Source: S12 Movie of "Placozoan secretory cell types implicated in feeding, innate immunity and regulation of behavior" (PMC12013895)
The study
The authors map secretory cell types in Trichoplax adhaerens H1, a flat ciliated animal without mouth or gut that feeds on algae beneath its lower surface. They use in situ hybridization, electron microscopy and live imaging.

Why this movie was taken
It is one of two live recordings of an animal with Rhodomonas salina microalgae. Confocal imaging (10X objective), spectrally unmixed, single merged panel. Red: LipidTOX, intact granules of lipophil cells (a secretory cell type of the lower epithelium). Cyan: FM1-43 in the seawater, cell membranes and contents of any released lipophil granules. Green: BZiPAR, an indicator that fluoresces when cut by trypsin. Magenta/pink: algae (autofluorescence plus dye). At the start the animal's margin is close to the substrate and its centre is raised, leaving a space (feeding pocket) containing algae. The printed clock runs from 0 to about 2.53 min; Methods give about 1.7 frames per second, the clock suggests slightly faster. Scale bar 50 µm.

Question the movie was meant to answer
Do the granule, algal and trypsin-indicator signals change while the animal is over algae, and if so where and when?

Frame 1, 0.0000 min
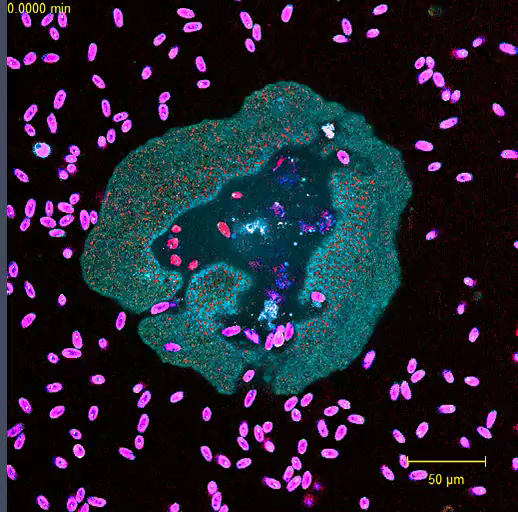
Trichoplax digests its food outside its body: the ciliated lower epithelium glides over algae, pauses and seals them beneath itself. In earlier work, lipophil cells near algae discharged a large apical granule, and nearby algae lysed within seconds (PMC4558020). The source of the proteases is less settled. In situ hybridization placed trypsin and chymotrypsin in the lipophil cells themselves (PMC6737977), while a later study attributes trypsin mainly to gland cells of the lower epithelium (PMC12855814). This recording tests whether granule loss, algal lysis and trypsin activity follow one another here, with BZiPAR reporting the protease step.

The animal, about 200 µm across, now holds a feeding pocket. Its margin lies against the substrate as a broad ring of FM1-43-stained epithelium, while the raised centre leaves a dark space. Lipophil cells still carry many intact LipidTOX-labelled granules, densest in the ring's inner part and sparse at its outer rim, so much of the secretory store is unspent. Several whole algae sit in the pocket, and others are caught in clefts of the margin. The pocket also holds ragged algal remains and strongly FM1-43-stained clumps, probably left from an earlier feeding bout, although released granule contents could contribute. A few pocket algae have a different dye balance from those outside, perhaps because they are already damaged. No clear BZiPAR signal is evident, giving a low protease baseline.

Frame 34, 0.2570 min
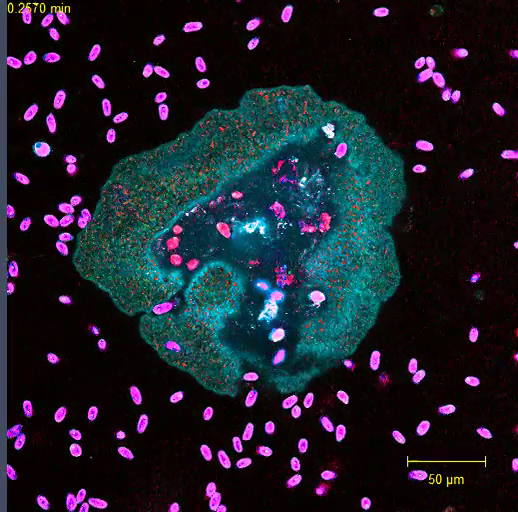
After about 14 seconds with little change, lipophil cells appear to discharge in a wave lasting roughly 2 seconds. FM1-43-bright wisps first burst from the inner margin beside the algae and old remains, then within about a second also line the opposite inner edge. LipidTOX-labelled granules thin out along the inner margin, most clearly beside the algae, as expected if their contents were released. In earlier work, too, a few lipophil cells next to algae fired first and many others followed within about 1.5 seconds (PMC4558020). Many granules remain elsewhere, so the store is only partly spent. The margin moves in the same burst: its inner edge pulls back and the pocket widens. Lifting out of the focal plane could therefore explain some of the granule loss, but not the new pocket material.

The clustered algae are flung apart, perhaps by firing their ejectosomes, as suggested for algae that jump during lysis (PMC4558020). Several turn pale with strong FM1-43 signal, probably because their membranes have become permeable, or because secretion coats them. Older algal remains shift in dye balance too, suggesting chemical exposure throughout the pocket, while algae outside keep their appearance. BZiPAR shows no clear rise in the pocket, so secretion and algal damage seem to precede detectable trypsin activity.

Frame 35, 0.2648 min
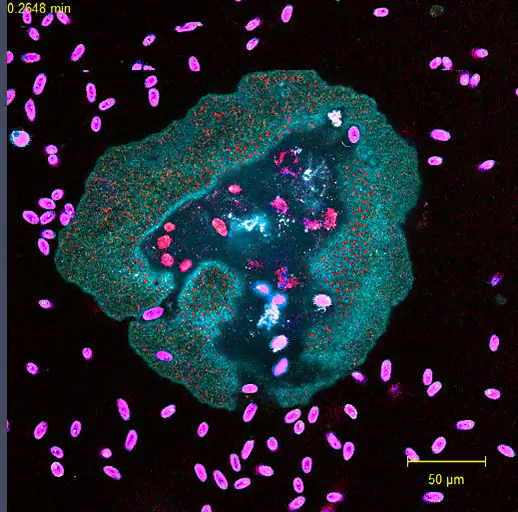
The animal is neither spreading nor opening its pocket further. Pocket, margin, trapped algae and distant algae all enlarge together by about 10% around one centre within half a second. This is almost certainly a zoom change made partway through the scan, so the printed scale bar may no longer hold.

Once that is discounted, the lower epithelium keeps its shape and shows no second wave of granule discharge. The lipophil cells still hold many LipidTOX-labelled granules. The puncta now look clearer in parts of the margin, but finer sampling could explain this, and half a second is too short to infer refilling.

Inside the pocket, FM1-43-bright specks and loose algal remnants shift slightly, and some fine debris beside the inner margin fades, probably as cilia stir or carry the material out of focus. The pale, FM1-43-rich algae remain so, which suggests lasting damage or coating. BZiPAR still shows no distinct rise in the pocket, so detectable trypsin activity has yet to follow the discharge.

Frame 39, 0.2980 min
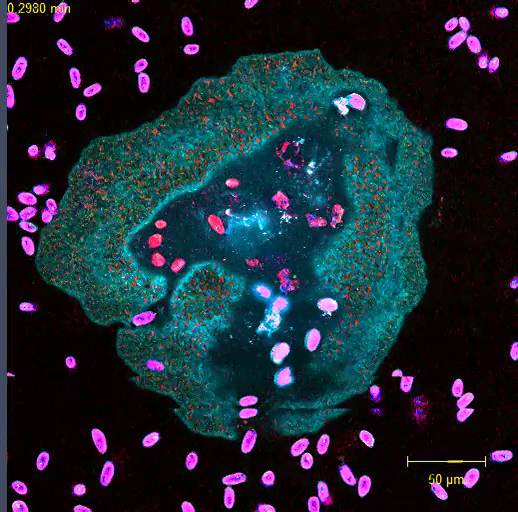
Chemical attack on the algae continues after the main discharge. An alga comes into focus beside the pocket's inner margin, probably settling or swept in by cilia. Within about a second its signal turns from mainly algal to pale and FM1-43-rimmed. The lowest pocket alga and the one beside the FM1-43-rich clump near the opposite end pale too, while algae outside do not. Released lipophil contents are probably permeabilizing their membranes, though coating or changing focus could contribute.

LipidTOX-labelled granules dwindle in the small patch of inner margin nearest the newly visible alga, perhaps a local second discharge. That edge is also dimming, so lifting out of focus remains possible. Elsewhere lipophil cells keep many granules.

A small dark gap opens in the margin, probably where the epithelium lifts or folds. Further overall enlargement is zoom, and the doubled alga at the margin is a scan artefact, not division. BZiPAR shows no clear rise, so algal damage still precedes detectable trypsin activity.

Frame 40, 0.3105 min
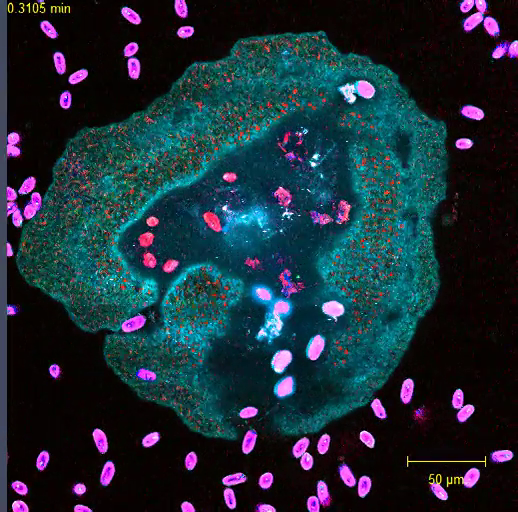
The lower epithelium keeps the pocket closed over most of its edge, and the lipophil cells show no new wave of discharge in these 0.75 seconds. LipidTOX-labelled granules remain plentiful and look crisper, which the last step of the zoom can explain. The doubled alga is single again, confirming the scan artefact.

The pocket algae that paled earlier stay pale and FM1-43-rimmed. The one trapped in the margin at the pocket's far end, next to the FM1-43-rich clump, goes on paling: its dark internal structure is now almost lost in an even, pale signal, as expected if its membranes are failing. Algae outside keep their normal signal, so damage remains confined to the space beneath the animal.

The outer margin opposite the cleft changes most: the dark gap persists and one or two smaller ones appear nearby, probably where the epithelium ripples or lifts out of focus. Apart from a possible isolated speck in algal debris, no larger than noise, BZiPAR does not rise, so trypsin activity still lags behind algal damage.

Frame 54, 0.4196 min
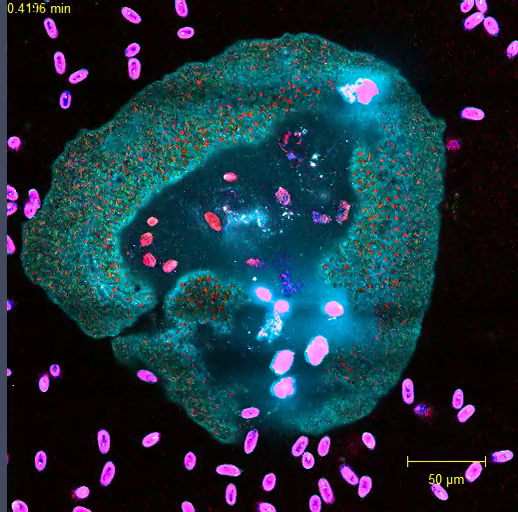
The algae under the animal now go from damaged to leaking. From about 0.35 min, diffuse signal in the FM1-43 channel spreads from the alga trapped at the far end of the margin, the one against the inner margin, and soon the lowest pocket algae. The halos grow over several seconds while some of these cells swell, which fits lysis and outward diffusion of soluble contents. Part of the halo may be leaked phycoerythrin, the alga's water-soluble pigment, rather than FM1-43. This supports the earlier hint that the far-end alga was paling. The pocket algae with a different dye balance form no halos, perhaps because they had already emptied.

Lipophil cells keep many LipidTOX-labelled granules; those near the halos fade, by discharge or masking by glow. The outer margin flattens and its dark gaps close, probably improving the seal. The alga in the cleft disappears, probably by swimming away. BZiPAR still shows no sustained rise, so lysis precedes detectable trypsin activity.

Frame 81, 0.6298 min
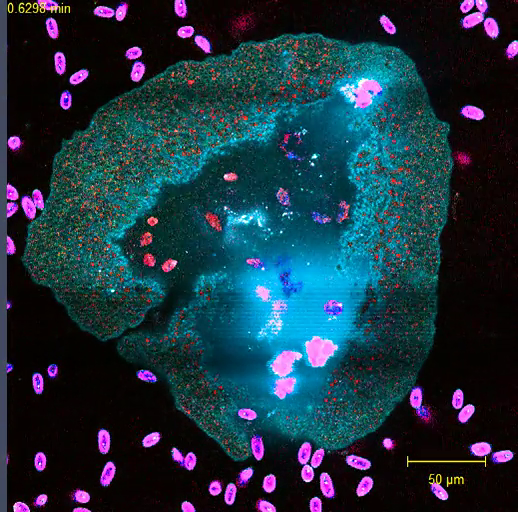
The trapped algae now empty into the pocket, turning separate leaks into a shared pool of dissolved contents. Over about 12 seconds the halos in the lower pocket merge into one broad cloud. The alga against the inner margin shrinks to a remnant with a different dye balance, supporting the idea that the similar ones seen earlier had already emptied. The lowest algae become lobed and ragged, and the far-end alga breaks open as its halo wanes, suggesting that its release is nearly spent. The cloud stays beneath the animal and the outer margin spreads by about 5%, so the pocket probably retains most of this soluble food. Algae outside stay whole.

The lipophil cells of the inner margin beside the leaking algae lose roughly half of their visible LipidTOX-labelled granules. Small holes open in this band, but its FM1-43-stained mesh stays sharp where puncta vanish, so a further local discharge is at least as likely as a change of focus. The lobe beside the cleft also loses its puncta, but it recedes as a whole, so lifting is the simpler reading there. In the flattening outer margin more granules come into view.

Trypsin-like activity probably begins in this interval. From about 0.55–0.6 min a faint BZiPAR rise appears first in the pocket's narrow arm, then in mid-pocket, some 20 seconds after the main discharge and about 14 after the first leaks. The cloud could hide an earlier or weaker rise elsewhere.

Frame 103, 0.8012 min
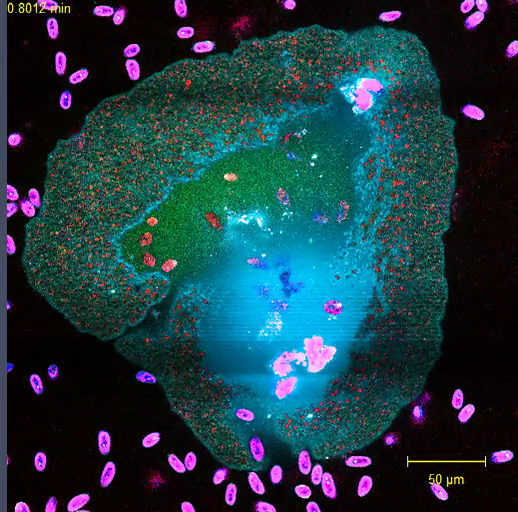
Trypsin-like activity now becomes unmistakable, opening the next phase of external digestion. The faint BZiPAR rise in the pocket's narrow arm strengthens steadily through this interval and spreads along the inner margin into mid-pocket, supporting the order of secretion, lysis, then proteolysis.

Neighbouring lipophil cells keep their large LipidTOX-labelled granules while the signal climbs. That fits gland cells of the lower epithelium as the source, as a later study proposes (PMC12855814), but in situ work also found trypsin in lipophil cells (PMC6737977), and enzyme released in the earlier discharge may act late. One possible brake is acid: in the related strain H2, feeding grooves fell to about pH 6 for tens of seconds (PMC12855814), which could slow a trypsin until pH recovers. Algal proteases also remain possible. The cleaved dye diffuses, so its gradient need not mark the secretion site, and the leaked cloud may hide activity elsewhere. Signal stays largely beneath the animal, suggesting that the seal retains enzyme and products.

Within the cloud, two pale algal bodies fade to remnants while the lowest algae fragment further. The cloud widens, the adjoining inner margin breaks up or leaves focus, and the outer margin spreads on most sides, enlarging the animal's footprint by about 7% in 10 seconds.

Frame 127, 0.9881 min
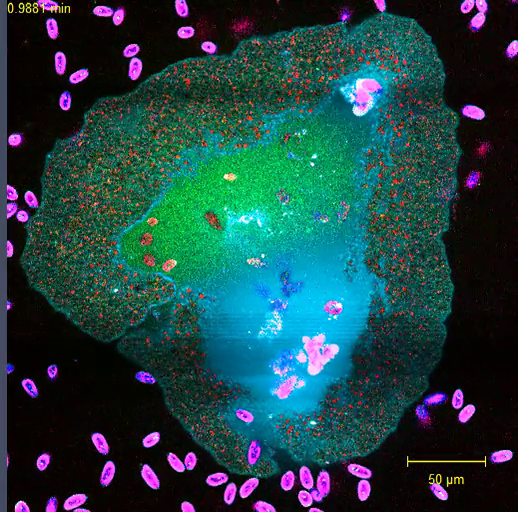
Proteolysis is spreading through the feeding pocket. Over about 11 seconds the BZiPAR signal brightens steadily and extends from the narrow arm across the middle of the pocket toward its far end, then into the edge of the algal cloud. The brightest zone now includes the mid-pocket beside the inner margin. Solid algal remnants barely move, so strong stirring is unlikely. The cleaved dye could diffuse this far in seconds, while its continued rise points to ongoing cleavage, perhaps by enzyme from several places along the epithelium. Adjacent lipophil cells still keep their LipidTOX-labelled granules, so the rise needs no new discharge of these. The strip of epithelium beside the cleft, which had receded, shows clear granules again, so part of its earlier loss was a change of height or focus.

Lysis also continues: one of the lowest algae loses most of its pigment signal between about 0.86 and 0.99 min, leaving a remnant. The cloud holds its strength at its core and brightens toward the lower edge of the pocket, so the algae still replace what diffuses away. It could still hide BZiPAR.

The outer margin spreads slightly and its cleft and lower notch narrow, which should help retain enzyme and products. Algae outside stay whole.

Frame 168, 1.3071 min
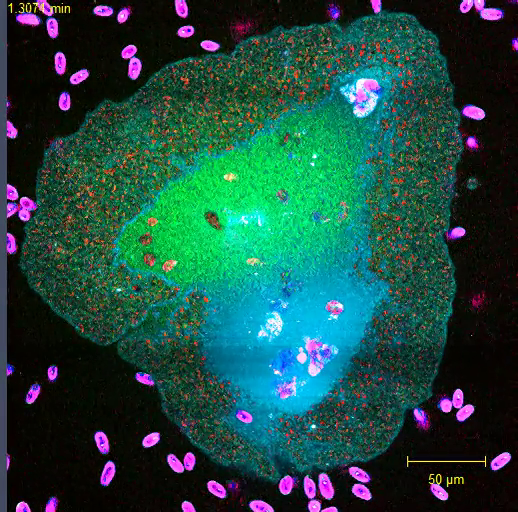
Proteolysis is still building, though more slowly toward the end, and the algae break down further. Over about 19 seconds, BZiPAR brightens throughout the narrow arm and mid-pocket, reaches the far inner margin and pushes into the cloud's near edge. The lower cloud still shows little BZiPAR signal, perhaps masked, or because enzyme and cleaved dye mix there slowly; fixed remnants again suggest little stirring. A weak signal also enters the nearly closed cleft, so the seal may be a little leaky there. Neighbouring lipophil cells keep their LipidTOX-labelled granules, so protease activity rises without a second large lipophil discharge.

The lowest algae go from solid pigment to patchy remnants, while the far-end alga becomes more FM1-43-rich as its pigment area shrinks. This probably reflects pigment loss and exposure of internal membranes. The cloud's upper core begins to dim while its sides brighten, so its solutes are spreading outward rather than simply being lost.

An alga at the lower margin disappears after about 1.25 min, probably by swimming away. Another nearby keeps its pigment, so damage remains local. The outer margin spreads slightly and the lower notch closes further, probably helping retain the digest.

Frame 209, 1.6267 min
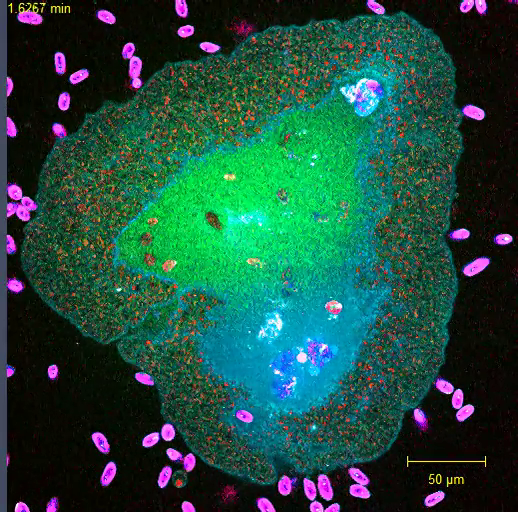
Digestion moves from release toward dispersal and slower breakdown, with proteolysis apparently levelling off. Over about 19 seconds BZiPAR stays strong in the narrow arm and mid-pocket without clearly brightening further. Cleavage may be slowing, or dye loss and bleaching may be balancing it. Its edge blends gradually into the algal cloud, as slow diffusion would produce.

The cloud dims markedly, so the lysed algae no longer replace what is lost by dilution, bleaching, leakage or perhaps uptake. The lowest algae and the far-end alga lose most of their remaining pink signal and take on the dye balance of emptied remnants. Water-soluble phycoerythrin has probably escaped, leaving membrane-bound pigment and stained debris.

Lipophil cells beside the cloud still hold LipidTOX-labelled granules, and these look clearer as the dark scan band fades. Part of the earlier granule dimming there was therefore probably optical, and this recovery is not refilling. The outer margin beside the cloud spreads slightly, while algae outside stay whole, so damage remains confined.

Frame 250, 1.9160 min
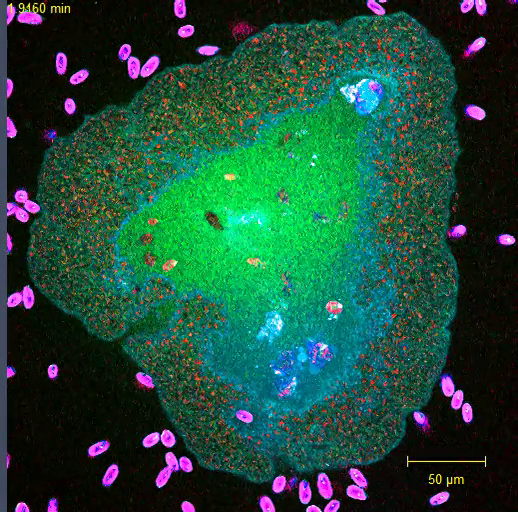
The chemical phase is winding down, and the animal itself begins to move. For most of these 17 seconds the algal cloud keeps dimming, its core losing about a third of its signal, while its border with the BZiPAR zone blurs, as expected if cleaved dye and algal solutes intermix by diffusion. BZiPAR itself holds nearly steady in the pocket, slipping by only a few percent, so dye loss, bleaching or perhaps uptake now roughly balances new cleavage. A small round body among the lowest algae turns from pinkish to pale, probably losing its last soluble pigment.

Then, in the last two or three seconds, the margin shifts. The lobe bordering the cleft draws inward, its inner edge bulges into the narrow arm, and the cleft opens. A dark gap appears around the far-end alga. The epithelium is probably contracting or changing height, perhaps starting to release the pocket, although a brief adjustment is possible. An open cleft could let digest escape, but no clear plume is seen. LipidTOX-labelled granules remain plentiful, so movement comes without another broad lipophil discharge.

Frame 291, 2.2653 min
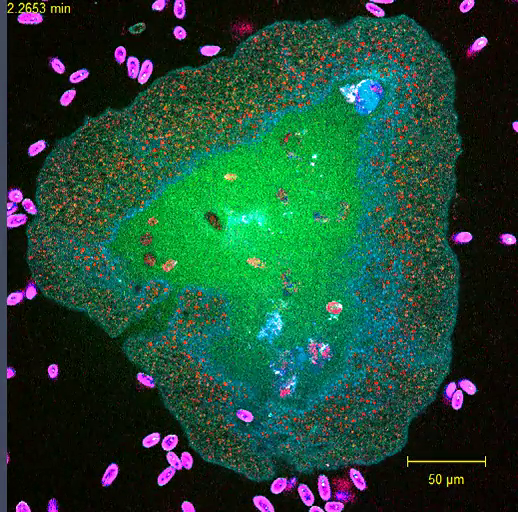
The pocket is now mainly mixing and clearing its digest, and the animal is not yet letting go. Over about 21 seconds, BZiPAR signal spreads into the former algal cloud while dimming by about a tenth in the narrow arm and mid-pocket. Diffusion of cleaved dye into the fading cloud would explain this, with dye loss, bleaching or perhaps uptake no longer outweighed by new cleavage.

The lowest algae lose more of their remaining signal and become patchy debris, and the round body among them disappears, probably by dispersing or leaving focus. The far-end remnant changes little.

Along the inner margin the FM1-43-rich band, still poor in granules, looks broader and the granules behind it crisper, probably because the epithelium shifts height or focus. Lipophil cells keep plentiful LipidTOX-labelled granules, with no new broad discharge.

The lobe beside the cleft folds further inward late in the interval, so the cleft stays open. A faint BZiPAR haze now builds in the water just outside it while the other edges of the animal stay level, so a little digest probably leaks out, far weaker than the signal within. The gap around the far-end alga narrows, favouring local adjustment over release.

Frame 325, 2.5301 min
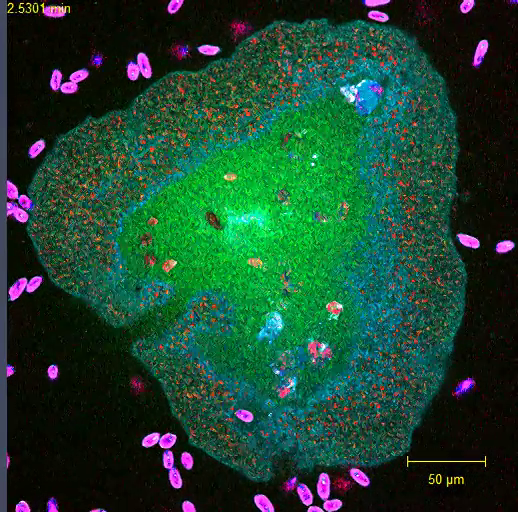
The animal ends the recording still holding most of its digest, with its margin loosening locally rather than letting go. Over about 16 seconds BZiPAR signal evens out further into the former algal cloud and dims by nearly another tenth in the mid-pocket. Diffusion with little new cleavage would explain this, though bleaching and slight leakage may contribute. The algal remnants barely change, so visible breakdown is nearly complete.

The margin is more active. At the end of the narrow arm the epithelium pushes into the pocket while its outer edge, toward the cleft, draws inward, so this part of the margin is contracting or shifting rather than spreading. The cleft widens as its lips draw apart. BZiPAR signal lies in the cleft and the faint haze just outside it persists, so a small leak continues without a strong plume. A dim patch in the margin beside the lower algae fades before that edge spreads outward, probably from brief lifting.

Lipophil cells keep plentiful LipidTOX-labelled granules, so most of the store outlasts this bout. Nearby outside algae change position and some leave, evidently still motile, and the pigmented alga at the lower margin stays whole: damage remained local throughout.

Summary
Trichoplax digests algae outside its body, in a pocket sealed beneath its lower epithelium by its margin. The pocket begins with whole algae, older remains and no clear BZiPAR signal. At about 0.23–0.26 min, lipophil cells appear to discharge, first beside the algae and within about a second along the opposite inner edge: LipidTOX-labelled granules thin out, FM1-43-bright material enters the pocket, and several algae pale. From about 0.34 min these algae swell and leak, and by 0.63 min their contents form a shared cloud. Meanwhile the inner margin beside them loses about half its visible granules.

Trypsin-like activity becomes detectable at about 0.55–0.6 min, first in the narrow arm, and is unmistakable by 0.66 min. It spreads through the pocket, strengthens until about 1.2–1.4 min and holds until about 1.9 min. As lysis proceeds the animal's footprint grows by about a fifth, while the algae lose pigment and fragment. The cloud fades from about 1.3 min. From about 1.9 min the margin shifts and the cleft reopens; BZiPAR then evens out and falls by roughly 15%, and a faint haze leaks from the cleft, but the animal still holds most of its digest at the end. Many granules remain, and most outside algae stay whole.

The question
The movie answers this partly: all three signals change, in order. Algal change and BZiPAR rise are clear. Frames around 0.298 min show paled pocket algae, 0.42–0.63 min lysis, 0.80 min strong early BZiPAR signal, and 1.63 min its plateau. Changes occur under the animal while algae outside stay whole.

Granule loss is less certain. The 0.257 min frame supports discharge along the inner margin, and loss there between about 0.42 and 0.6 min, where the stained mesh stays in focus, supports a further local release. Epithelial movement could contribute: granules in the lobe beside the cleft vanished and later reappeared, more outer granules came into view as the margin flattened, and the zoom change prevents simple before-and-after counts. Causation is not shown. BZiPAR's first appearance need not mark the protease source, because cleaved dye diffuses and the leaked cloud may hide signal.

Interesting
1. Proteolysis appears about 20 s after the main lipophil discharge, first in the narrow arm among old remnants rather than beside the freshly leaking algae. Leaked contents may trigger gland cells, which a later study names as the main trypsin source (PMC12855814), although trypsin was also found in lipophil cells (PMC6737977). Alternatively a zymogen may need activation, or transient acidity, seen in feeding grooves of strain H2 (PMC12855814), may hold a trypsin back. I am moderately sure of the delay, less of the location because of masking. Adding algal lysate or purified trypsin with BZiPAR and a pH reporter, with and without inhibitors, would separate these.

2. One pigmented alga at the lower margin stays whole to the end, although lysis occurs nearby. The epithelium may isolate it from secretion, or it may lie outside the pocket. Its survival is clear, its depth uncertain. Confocal stacks with an inert fluorescent tracer would show whether pocket fluid reaches it.

3. Cleft movement begins at about 1.9 min, while BZiPAR is still near its plateau; the clearer decline follows. Falling BZiPAR is therefore unlikely to be the cue, and leakage through the opened cleft may add to the decline. The fading algal cloud, already well under way, is a possible cue, but coincidence is quite possible. Repeated recordings, with algal products perfused or proteases inhibited, would test whether release timing shifts.

